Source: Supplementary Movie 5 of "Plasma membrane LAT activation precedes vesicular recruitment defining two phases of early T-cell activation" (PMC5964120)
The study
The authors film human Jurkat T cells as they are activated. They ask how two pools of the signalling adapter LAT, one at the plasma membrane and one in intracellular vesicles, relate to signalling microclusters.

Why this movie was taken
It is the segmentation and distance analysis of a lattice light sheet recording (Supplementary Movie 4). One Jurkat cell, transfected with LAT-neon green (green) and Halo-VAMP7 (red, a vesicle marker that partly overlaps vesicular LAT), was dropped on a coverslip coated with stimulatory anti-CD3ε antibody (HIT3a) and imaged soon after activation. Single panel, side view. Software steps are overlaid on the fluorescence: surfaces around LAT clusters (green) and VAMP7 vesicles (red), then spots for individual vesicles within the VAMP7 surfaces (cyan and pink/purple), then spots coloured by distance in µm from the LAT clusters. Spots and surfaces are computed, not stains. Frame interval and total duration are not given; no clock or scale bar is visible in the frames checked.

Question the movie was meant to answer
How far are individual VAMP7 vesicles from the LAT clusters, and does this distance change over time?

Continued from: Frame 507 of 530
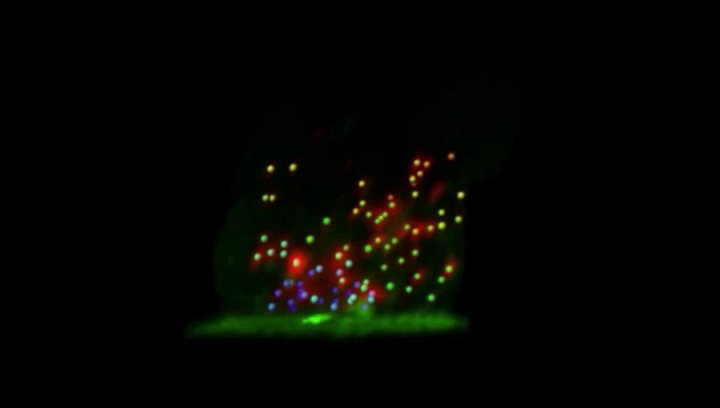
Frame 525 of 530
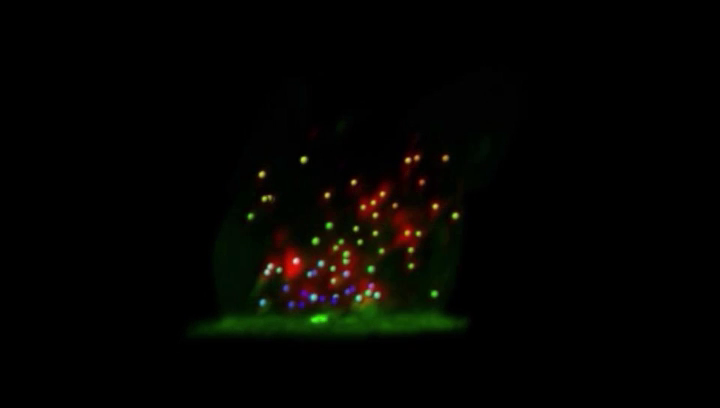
The cell ends this interval with its near VAMP7 layer intact while the surviving LAT cluster shrinks in outline. The cluster shortens to a compact patch, although vesicles coded as near still line up above it at every step. The whole LAT-labelled foot also dims, by roughly 15%, so photobleaching can account for part of the shrinkage, and LAT dispersing or condensing could add to it. Either way, nearby vesicles do not visibly enlarge the cluster.

Traffic stays bidirectional. The lower pool's brightest compartment dips toward the contact, then climbs back to about its starting height. The high pool stretches into two slanted streaks, probably along microtubules, then regroups without advancing. Most spots low on its flank disappear, so few vesicles there remain near the contact; dimming below detection could contribute.

VAMP7 overlaps the LAT dome more clearly at the end, consistent with a shared compartment or overlap in depth, without visible fusion. A LAT-rich strand also rises at the lower pool's outer edge, probably a ruffle. Overall, the distances suggest a persistent near population with exchange, and no steady convergence of all VAMP7 vesicles on LAT.

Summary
Engaged receptors cluster LAT at the T cell's antibody-bound contact, while VAMP7 vesicles shuttle around the nucleus, probably along microtubules. Matched to the clocked recording it comes from (Supplementary Movie 4), this movie spans roughly 4 minutes, with a new time point about every 2.5 s. At frame 1, LAT clusters already sit at the contact and VAMP7 lies above them, in one high and one lower pool. Frames 1–53 hold one time point. From 54 to about 95 the lower pool sinks and its base reaches the LAT layer. LAT's outlined area roughly doubles from 57 to 80, then falls to small patches by 130. Around 99–145 the high pool extends tails downward, and the pools nearly link beneath the nucleus before retreating. LAT recovers by 152; a second hold (152–176) introduces the spots, which resolve dozens of probable vesicles. Many form a basal row above LAT by 233, which loosens by 303. LAT consolidates into one cluster by 368, nearly divides by 439, and leaves a compact patch by 525. The foot widens from about 15 to 16.5 µm by roughly frame 150–177, then contracts to about 14.5 µm by roughly frame 450. Both pools end lower than at frame 1, but individual compartments move both ways. No fusion is visible, though rapid exocytosis can be missed at lattice light sheet speeds (PMC7870797).

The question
Partly. Distance-coded frames (375–525) show a range: near vesicles in the lower pool's base and beneath the nucleus, distant ones in the high pool and upper flanks. The movie has no colour key. With the scale borrowed from Supplementary Movie 4, near-coded vesicles lie at a median of about 1–2 µm from LAT in side view and the farthest group at about 4–8 µm; true distances may be larger. Distances do change. Before coding, the gap between the lower pool and LAT narrows from about 1.5 µm at frame 1 to about 0.5 µm or less by 80–125. During coding, 8–17 of roughly 70 detected vesicles read as near at every step, while more vesicles carry far values late on. Some of that shift follows from LAT no longer being outlined as a cluster, so it need not mean vesicle retreat. The spots are not visibly tracked, so individual histories are unknown. The movie shows proximity, without establishing LAT delivery.

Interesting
LAT clusters grew as the lower pool first came down (57–80), then shrank severalfold by 130 with VAMP7 still just above. Proximity alone is therefore not enough to maintain a cluster. Other work from the same field describes an early phase of surface LAT, then vesicles whose contacts coincide with LAT oscillations (PMC7870797). The rise and fall are fairly certain, the cause is not. LAT fluorescence across the cell falls by nearly half in Supplementary Movie 4, so photobleaching probably contributes to the late shrinkage. Photoactivatable LAT with pH-sensitive VAMP7 in TIRF could separate delivery from loss.

Vesicle files curved beneath the probable nucleus and nearly joined the pools (139–303), suggesting exchange along shared microtubules. Moderate confidence in the files, low in exchange, because segmentation reassigns spots. Photoconverting one pool, with microtubules and centrosome labelled and nocodazole as a test, would show this.

LAT-rich folds rose and collapsed along the foot (107–145), whereas the foot is thinner and flatter at 525. Actin ruffling may subside as the foot stops spreading and contracts, and could imitate LAT recruitment. Moderate confidence; LifeAct, a membrane marker and Arp2/3 inhibition would test it.

